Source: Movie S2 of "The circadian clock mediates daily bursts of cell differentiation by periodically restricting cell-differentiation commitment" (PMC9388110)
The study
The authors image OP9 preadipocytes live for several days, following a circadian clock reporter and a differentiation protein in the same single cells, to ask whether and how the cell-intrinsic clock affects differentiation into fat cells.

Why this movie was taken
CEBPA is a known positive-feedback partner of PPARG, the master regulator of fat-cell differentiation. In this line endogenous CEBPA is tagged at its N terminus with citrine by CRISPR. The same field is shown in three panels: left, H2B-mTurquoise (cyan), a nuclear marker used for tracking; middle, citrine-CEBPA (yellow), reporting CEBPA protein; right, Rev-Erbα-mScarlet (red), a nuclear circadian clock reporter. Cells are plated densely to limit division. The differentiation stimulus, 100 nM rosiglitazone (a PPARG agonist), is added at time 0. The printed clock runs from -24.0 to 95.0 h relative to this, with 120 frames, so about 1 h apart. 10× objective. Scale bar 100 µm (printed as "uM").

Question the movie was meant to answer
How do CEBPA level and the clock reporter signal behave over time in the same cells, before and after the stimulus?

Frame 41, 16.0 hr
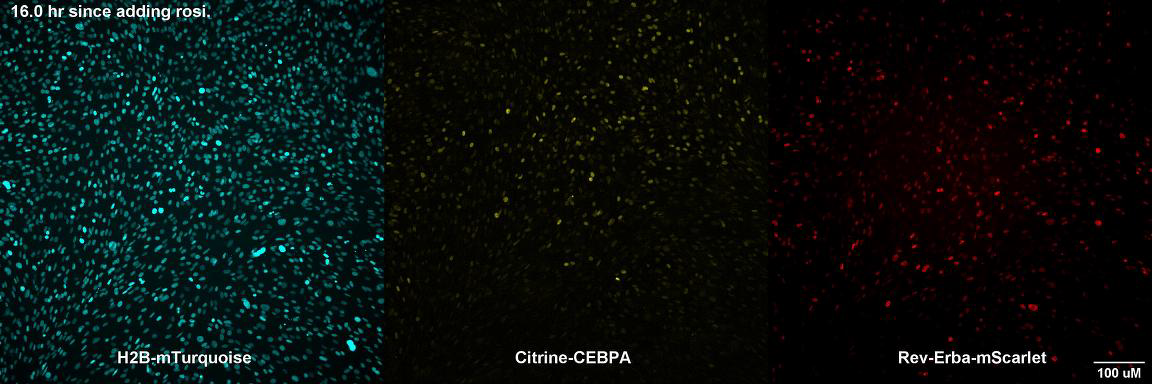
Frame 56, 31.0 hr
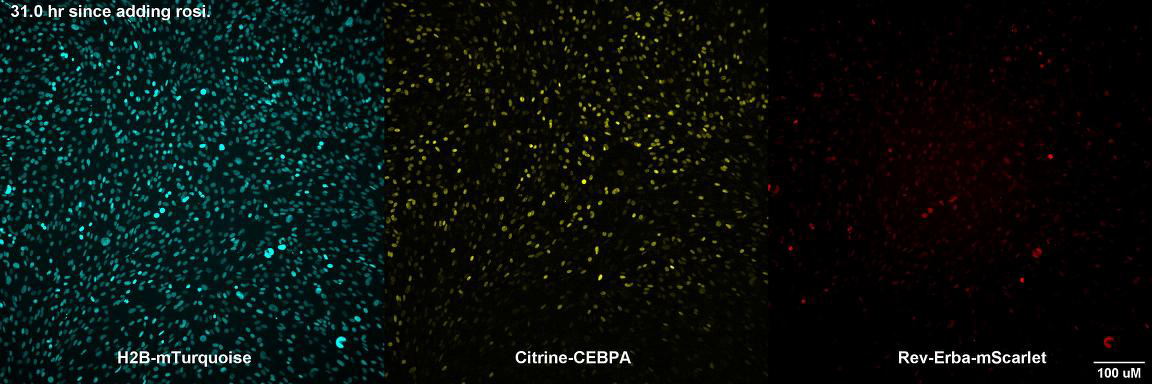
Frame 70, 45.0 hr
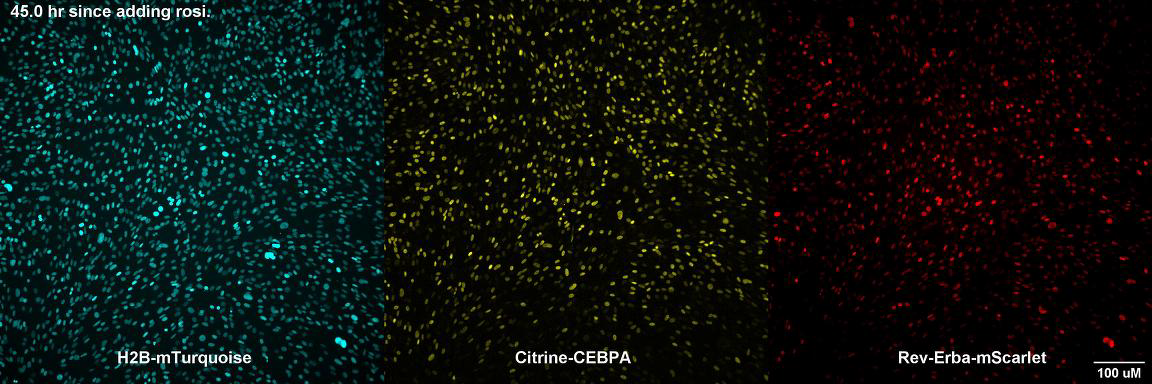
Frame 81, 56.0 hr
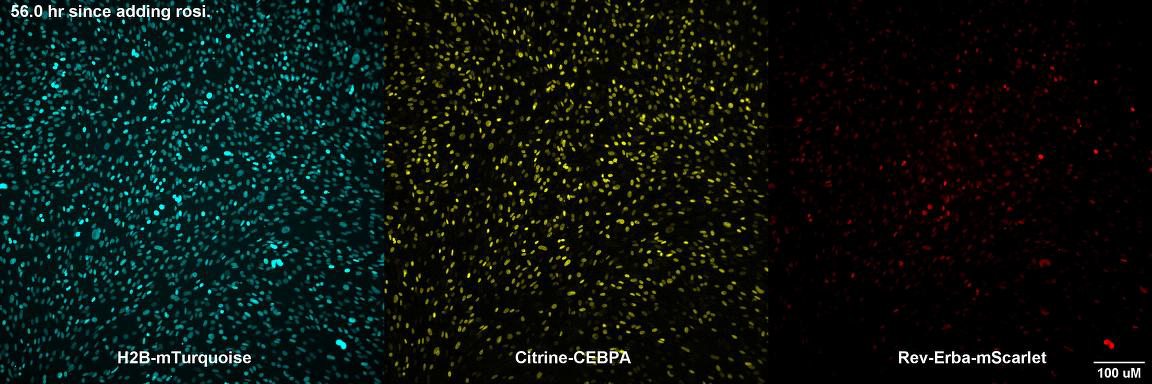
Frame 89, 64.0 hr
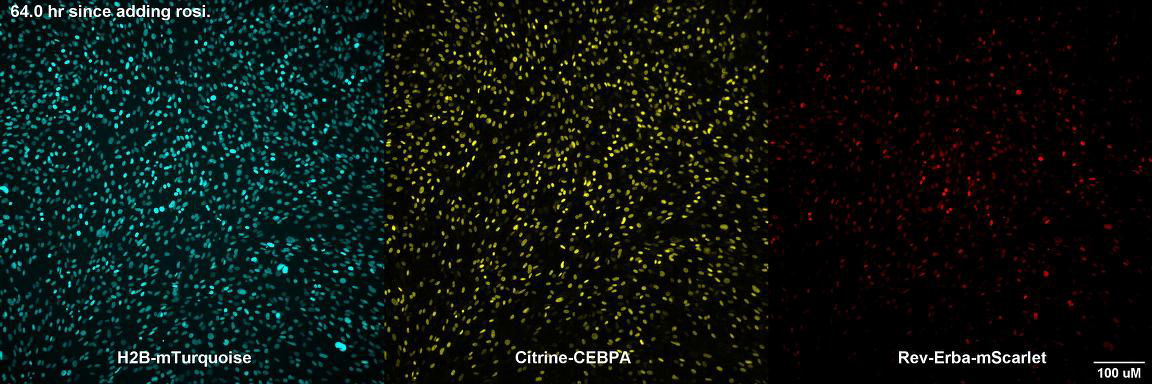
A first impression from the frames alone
A smooth population CEBPA rise could hide daily clock-gated commitment in single cells. Mean CEBPA climbs while Rev-Erbα is falling, low, rising and high, so the layer shows no daily steps. There is one hint of unevenness: the typical nucleus made most of its 31-45 h gain after about 36 h, just after the Rev-Erbα trough. CEBPA is a slowly integrated, long-accumulating signal, so brief windows of faster synthesis or commitment would be smoothed, and drifting phases would smooth them further. That the synthesis rate or the commitment point, not the level, is clock-linked is inference. The earlier phase test was negative but weak.

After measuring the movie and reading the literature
CEBPA rises smoothly; its daily rhythm is published
Across the cell layer the fat-cell protein CEBPA climbs without visible daily steps; this movie alone cannot prove a hidden daily rhythm in single cells, but the source paper already plots one and shows it goes when the clock is disabled.

What could not be tested comes first. There is no clock-disrupted or unstimulated movie, no raw data and no measured crosstalk, and whole-experiment tracking failed (54 tracks of 100 h). So cause and commitment gating are untested in these pixels.

When preadipocytes are pushed toward fat, CEBPA builds up for days while the clock keeps turning. The first reader saw a smooth climb and guessed that daily, clock-linked windows of faster gain lie hidden in single cells.

The smooth climb is real. In ~1,000 nuclei of one field, mean CEBPA rises through Rev-Erbα peaks and troughs alike, with no measurable 24.5-h component in its slope. That test misses rhythms under about 30%. The uneven median gain after 36 h is numerically right but is not a clock mark: bright cells climb fastest at 17-29 h and the typical cell at 46-60 h, as staggered switching would give.

Against each cell's own Rev-Erbα phase, short-window CEBPA slope is highest late in the rising phase, a 16% modulation that no scrambled-phase set matched (0/400). Yet only 257 of 467 tracks follow the pattern, and subtracting 1.1% red crosstalk leaves 241 of 467. The cyan marker also locks weakly, no single time block is significant alone, and 187 threshold crossings show no phase preference. PPARG in Movie S1 shows a larger effect (313/495), but crosstalk subtraction reverses it (142/495). The movies are compatible with a clock link and do not prove it.

The source paper carries the claim. It says the overall rise masks circadian changes, plots CEBPA slope against the clock in ~5,000 cells with a maximum at ~1.4π, and shows the oscillation lost on Bmal1 knockdown. CEBPA mRNA cycles too, independent of fluorescence. Daily commitment bursts, defined by PPARG, follow clock phase and period; CEBPA knockdown damps the PPARG slope rhythm; and the model places the clock on CEBPA. Earlier work showed CLOCK binding at two C/ebpα E-boxes.

One part of the guess is wrong: CEBPA is not a slow integrator. The paper gives a half-life of ~3 h and makes FABP4 the slow partner. The rhythm is hidden chiefly because it is small beside a large rise.

Verdict: observation confirmed; the clock-linked reading is the paper's own conclusion, only weakly echoed here; the slow-integration mechanism is contradicted. Nothing new is established.

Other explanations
1. Red-to-yellow crosstalk or shared error (focus, segmentation, mislinks) makes the movie's phase-locked slope. For: such a signal peaks near 1.5π; 1.1% subtraction takes 257/467 to 241/467; cyan locks. Against: scrambled phases give 0/400; relative to its level the CEBPA modulation is about four times cyan's (0.155 on 39 versus 0.129 on 141); amplitude is larger in bright cells (0.416 versus 0.067), although class 25-60 shows none. The pre-stimulus estimate is 0.7%, itself inflated if CEBPA truly cycles. About 50% as a major contributor here; under 10% as the account of the paper's result.
2. No clock link. For: flat population slope and unphased crossings, 187 and 165; ideal power at 30% modulation is 77% and 70%, before tracking error. Against: siBmal1 panel. About 10%.
3. The gain after 36 h is a clock window. For: timing just after the trough. Against: the median is fastest at 46-60 h and other percentiles at other times. About 5%.

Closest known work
PMC9388110 (opened; source): same line, same slope-versus-phase analysis, Bmal1 knockdown; it defines commitment by PPARG and calls CEBPA fast, not slow. PMC3594305 (opened): CLOCK binds two E-boxes of C/ebpα and drives its circadian expression in liver and NIH3T3; same clock link, but bulk and not during differentiation. PMC9721491 (not opened, abstract only): FABP4 and commitment in live cells; no clock in the part seen. Left as new: nothing established; only the absence of phase preference in CEBPA's own threshold crossings, a weak null.

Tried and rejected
Long-track inflection times: only 54 CEBPA tracks reach 100 h, and 7.6% of hourly steps jump. Population periodicity: none for CEBPA, blind below ~30%; the same test on PPARG was not significant either (lowest p=0.06), so the positive control was weak. First injection was added on top of the existing signal; replaced by injection into scrambled phases. The paper's ~5-h CEBPA-before-PPARG lag was not reproduced (1.68π versus 1.63π). Script in a check gave no output; replaced by a check. Earlier cyan comparison used the wrong level (112); corrected to 141.

